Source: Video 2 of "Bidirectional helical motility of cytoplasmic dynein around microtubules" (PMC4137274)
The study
The authors suspend a microtubule between large polystyrene beads fixed to the glass, so that motors can reach all sides of it, and track in 3D how dynein carries cargo along it. This is an in vitro assay with purified proteins; there are no cells.

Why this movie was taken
It is an example recording of a 0.5 µm cargo bead coated with several GST-Dyn331kD motors (tail-truncated yeast dynein dimerised with GST), at 1 mM ATP. The bead is placed on the microtubule with an optical trap, which is turned off once it binds and moves. Single bright-field panel. The large beads holding the microtubule are 2 µm across. Faint lines between them are probably the superimposed fluorescent microtubule image, as stated for Video 1 but not for this one. Cargo bead brightness changes with its height (z): brighter means higher z in the authors' calibration. Recorded at 100 ms per frame; the printed clock runs from 0.0 to 75.0 s. Scale bar length not stated.

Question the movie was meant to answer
What path does a cargo bead carried by multiple dynein dimers take relative to a suspended microtubule?

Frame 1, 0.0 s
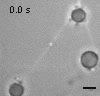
Dynein motors on a cargo bead have a microtubule to walk along whose whole circumference is open to them, because large anchor beads hold it clear of the glass. Each GST-Dyn331kD dimer pairs two yeast motor heads. From other work, ATP hydrolysis in the AAA+ ring drives a linker swing and, through the stalk, controls the grip of the microtubule-binding domain. The dimer steps toward the minus end, with variable step lengths and frequent sideways steps onto neighbouring protofilaments. On a glass-bound microtubule, the surface would block a 0.5 µm bead from passing underneath. Here the experiment asks whether a team of dimers sharing one cargo keeps to one side, wanders or circles the microtubule as it advances.

The cargo now sits as a compact bright spot on the faint line, probably the microtubule, joining two anchor beads, somewhat nearer one than the other. That position fits motors already bound to the lattice, although one frame cannot separate this from the trap still holding the bead. The bead's brightness suggests a relatively high position, perhaps above the microtubule, but this needs later frames for comparison. The microtubule's polarity is unmarked, so the bead's net travel should reveal the minus end.

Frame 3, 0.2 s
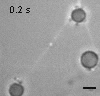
The motor team has not carried its cargo a detectable distance in these 0.2 s: the bead stays on the probable microtubule line at much the same brightness, so there is no sign of a height change either. This is expected for a slow motor. In other work, GST-Dyn331kD moves at roughly 0.1 µm/s at saturating ATP, so the bead should advance only about 20 nm, or a few steps, far less than its own diameter. Stepping could therefore be under way without showing here.

The stillness does say that the bead is held. A free 0.5 µm bead in water would typically diffuse about half a micrometre along each axis in this time, roughly its own width, and would probably have visibly left its place. Dynein heads gripping the lattice would restrain it in this way, but so would the optical trap if it were still on; only sustained travel along the microtubule will show that the motors are driving it.

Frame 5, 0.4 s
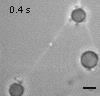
The motor team still has not moved its cargo measurably: the bead holds its place on the probable microtubule line, and its brightness differs by no more than frame-to-frame flicker, so neither a forward run nor a height change can be claimed. At the roughly 0.1 µm/s known for this dimer, 0.4 s of stepping would add only about 40 nm, so slow walking and a pause remain equally possible.

The hold has now lasted through a second interval without visible sideways wandering, which strengthens the case for a tether but not for motors over the trap. If several dimers are engaged, their unsynchronised heads would probably keep the bead attached while individual heads release and rebind, limiting its swing around the lattice over such short times.

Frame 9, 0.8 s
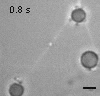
The motor team still has not clearly advanced its cargo along the microtubule, but the bead may have begun to edge sideways. By 0.8 s it sits perhaps 50 nm to the side of the line facing away from the third anchor bead, judging scale from the 2 µm anchor beads, with little displacement along the line. That is close to the limit of what can be read here, so it is a hint rather than an event.

If it is real, either sideways stepping onto neighbouring protofilaments or thermal swinging of the bead on its motor tethers could produce it. For a bead on top of the microtubule, such a small sideways shift would lower its centre by only a few nanometres, so the nearly unchanged brightness does not argue against the start of a turn. Persistence in one direction would favour motor-driven rotation; a return would favour tethered jitter.

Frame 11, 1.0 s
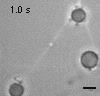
The motor team lets its cargo swing back across the microtubule without clearly advancing it. The bead shifts roughly 90 nm toward the third anchor bead, reversing the sideways hint at 0.8 s, with almost no displacement along the line. This reversal favours tethered jitter over the start of a steady turn: dimers attached at a few points probably let the bead rock while their heads hold the lattice.

Geometry makes such rocking conspicuous. The bead's centre lies nearly 0.3 µm from the microtubule axis, so 90 nm corresponds to only about 18° of rotation, less than the roughly 28° between neighbouring protofilaments of a 13-protofilament microtubule. A single sidestep, or a change in which dimers bear the load, could therefore also produce it. The bead looks slightly dimmer and softer, but not enough to establish a drop in height, and weak trapping still cannot be excluded.

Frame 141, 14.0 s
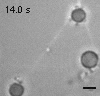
The dynein team is now hauling its cargo and also taking it around the microtubule. Over 13 s the bead has advanced about 0.9 µm along the probable microtubule toward the farther anchor, near 70 nm/s, judging scale from the anchors. Progress along this line, without the bead being lost, is what motors stepping under ATP should produce, and a stationary trap could not. Dynein walks to the minus end, so that end probably lies toward the farther anchor.

Twice the bright bead crossed over the top, at about 1.4-2.4 s and 5.8-7.2 s, each time moving to the flank facing away from the third anchor. It then faded to a faint dark spot, meaning lower z (3.8-4.6 s and 8.8-12.2 s), and brightened again on the third-anchor flank. Rolling back over the top would have kept it bright, so it most probably passed underneath. One circle runs from the rise at 4.8 s to the rise at 12.4 s, over about 0.5 µm of travel. At 14.0 s the bead is high on the third-anchor flank, about 0.2 µm out, and starting over the top again.

Freely reversible rocking would not bring the bead round the same way twice. Sidesteps with a net bias probably drive the turn: one circle needs about thirteen of them, spread over some 65 tubulin-dimer lengths of 8 nm.

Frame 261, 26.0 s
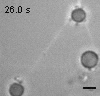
The dynein team has circled the microtubule twice more and is now carrying its cargo underneath for another turn, while continuing toward the presumed minus end by about 1 µm, near 85 nm/s. The bright bead crossed the top to the flank facing away from the third anchor at 14-16 s, went low at 16.4-18.2 s, and rose on the third-anchor side at 18.4 s. It repeated the circuit, low this time for only about 0.4 s at 21.2-21.4 s, and rose again at 21.6 s. At 25.0 s it was still bright, but about 0.2 µm out on the far flank; it faded by 25.4 s, and at 26.0 s is a faint dark spot near the axis, meaning lower z.

Each passage takes the same route, so the turning is directional rather than a swing back and forth. The second circle took about 3 s and 0.25 µm of travel, against 6 s and 0.5 µm for the first, so sideways progress is less regular than forward progress.

The motors need not travel far to move the cargo so much: a quarter-turn spans only about three protofilaments, roughly 20 nm around the lattice, while the bead's centre sweeps some 0.4 µm. Net sideways stepping could do this, probably with some tether swing adding to the fastest passages.

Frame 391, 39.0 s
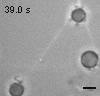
The dynein team has kept its cargo attached and taken it round the microtubule two more full times. The bead rose on the third-anchor flank at 26.6 s, crossed the top while bright at about 28-30 s, and reached the flank facing away from the third anchor. It was low at 32.2-32.8 s and bright again on the third-anchor side at 33.0 s. The second circuit followed the same order: over the top at about 35-37 s, roughly 0.2 µm out on the far flank at 38.0 s, almost invisible at 38.4-38.6 s, and by 39.0 s bright and about 0.2 µm out on the third-anchor side.

The two circles took about 6.4 and 6.0 s and advanced about 0.4 µm each. With the upper crossing seen moving one way and each low phase joining the far flank to the third-anchor flank, repeated circling explains the path better than reversal. Forward travel since 26.0 s is about 0.8 µm, near 60 nm/s, which rules out a sinking, detached bead.

A half-turn spans about six or seven protofilaments, and the lower half is covered here in less than a second. Net sidestepping probably drives it, although bead swing on its tethers may explain part of its speed.

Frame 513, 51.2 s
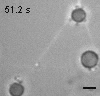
The dynein team has turned its cargo faster than before, making three circles in about 11.5 s while advancing it about 0.95 µm toward the presumed minus end, near 80 nm/s. After the rise at 39.0 s, the bead came up on the third-anchor flank again at 42.8, 45.2 and 50.4 s. Each time it crossed the top while bright, reached the opposite flank and dimmed before returning. At 51.2 s it is bright, roughly 0.2 µm out on the third-anchor side.

The circles took about 3.8, 2.4 and 5.2 s, over about 0.35, 0.20 and 0.35 µm of travel. In the tightest one, some thirteen net sidesteps accompanied only about 25 tubulin lengths of advance, or one sidestep for every two dimers. Forward speed hardly changed, so sideways bias seems able to vary without slowing transport. A change in which dimers bear the load is a possible cause, but the motors themselves are not seen.

The sense is the same in every turn. Assuming the same camera orientation, it is opposite to that in the paper's recording of this construct labelled right-handed and matches its kinesin-1 recording labelled left-handed, so this helix is probably left-handed.

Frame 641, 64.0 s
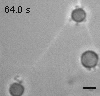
The dynein team has completed another slow circle and is again carrying its cargo beneath the microtubule, where the bead almost matches the background. After 51.2 s the bead lingered on the third-anchor flank, crossed the top at about 53.5-54.6 s, and stayed on the opposite flank until 56.2 s. It was low from 56.4 s, flashed bright on the third-anchor side at 58.0-58.2 s, dimmed again, and settled there from 59.0 s. It then crossed the top once more, reached the far flank by 62.4 s and faded. From 62.6 to 64.0 s only a faint dark trace remains near the line.

This circle took about 8.6 s and 0.65 µm, the slowest and longest so far, yet the bead covered about 0.9 µm between 51.2 and 62.4 s, near 80 nm/s. The motors therefore slowed their turning without slowing their advance. The flash at 58 s looks like a rise that slipped back before holding; tether swing or the release of one load-bearing dimer could produce it.

Detachment cannot be ruled out from the fading alone, but the bead disappeared from the same flank, in the same way, as in every earlier low phase from which it returned, so a passage underneath is much more likely.

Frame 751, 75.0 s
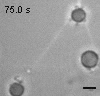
The dynein team still holds its cargo and is carrying it over the top of the microtubule once more, but forward transport has slowed. The bead re-emerged on the third-anchor flank at 64.6 s, so it had been underneath rather than detached. It crossed the top at about 65.6-67 s, stayed on the opposite flank until 70.6 s, passed underneath at 70.8-71.6 s and rose again at 71.8 s. It lies roughly 2 µm short of the far anchor's surface.

From 74.0 to 75.0 s the bead stays bright while crossing nearly 0.4 µm, from the third-anchor side to the opposite flank, but advances only about 0.04 µm. Such a crossing spans roughly 100°, or three to four protofilaments, with almost no forward stepping. Sidesteps biased in one direction probably drive the turning, with tether swing adding to its speed; individual steps are not resolved.

The sense is unchanged after twelve full circles, which strongly favours a helix of one hand over back-and-forth rolling. Net advance since 64.0 s is only about 0.5 µm, near 45 nm/s, and nearer 30 nm/s after 68 s. Opposing dimers, or fewer engaged motors, could cause this slowing, but nothing in the movie reports motor number.

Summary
Several GST-Dyn331kD dimers share one cargo bead. From other work, ATP-driven steps carry them toward the minus end and sometimes onto neighbouring protofilaments. The suspended microtubule lets the cargo follow those sidesteps all the way round.

From 0.0 to 1.0 s the bead held its place and rocked sideways by under 0.1 µm. It then advanced toward the farther anchor, probably the minus end, while circling the microtubule. In each turn it crossed the top, bright, from the third-anchor side to the opposite flank, dimmed as it passed underneath, and rose again on the third-anchor side. It passed underneath thirteen times, and twelve full circles ran from 4.8 to 71.8 s. A turn took about 5.6 s (2.4-8.6 s) and 0.4 µm of travel (0.2-0.65 µm). Net travel was about 5 µm, near 70 nm/s, and slowed after about 65 s. The bead apparently never detached. The motors thus combined forward transport with one-way turning, probably through net sidestepping plus tether swing.

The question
The cargo follows a helix around the microtubule, always turning in the same sense. The upper half of each turn is seen directly as a sideways crossing; the lower half is inferred from low brightness, although a faint dark spot sometimes remains there. No lasting reversal occurred, only brief swings and one rise at 58 s that slipped back for about half a second. The helix is probably left-handed: this bead crosses the top in the opposite sense to the paper's recording of the same construct labelled right-handed, and in the same sense as its kinesin-1 recording labelled left-handed. This assumes one camera orientation for all the recordings. The opposite senses suggest that this construct has no fixed handedness, but one bead of each kind cannot say how often either occurs.

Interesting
1. Turning and advance are loosely coupled. Turn duration varied more than threefold, while forward speed stayed at about 60-85 nm/s until the last ten seconds. On average there was one net sidestep for every four tubulin lengths, and one for every two in the tightest circle. Fairly confident in the timing, less so in the cause; vary motor number and linker stiffness while tracking 3D angle.

2. The lattice alone does not set this path. Protofilaments of a 13-protofilament microtubule run straight, and those of a 14-protofilament one twist left-handed over 6-8 µm (PMC7876049), against about 0.4 µm per turn here. Confident; in a different geometry, microtubules gliding on porcine dynein also rotate much faster than their lattice twist, once per about 1.4 µm (PMC4569553).

3. Transport is slower than the 128 nm/s measured for single GST-dynein331 molecules (PMC5732302). Dimers may hinder one another, or sidesteps may cost forward progress, although the tightest circles came during unslowed advance. Low confidence, since assay conditions differ; titrate motors per bead and measure single-motor speed alongside.

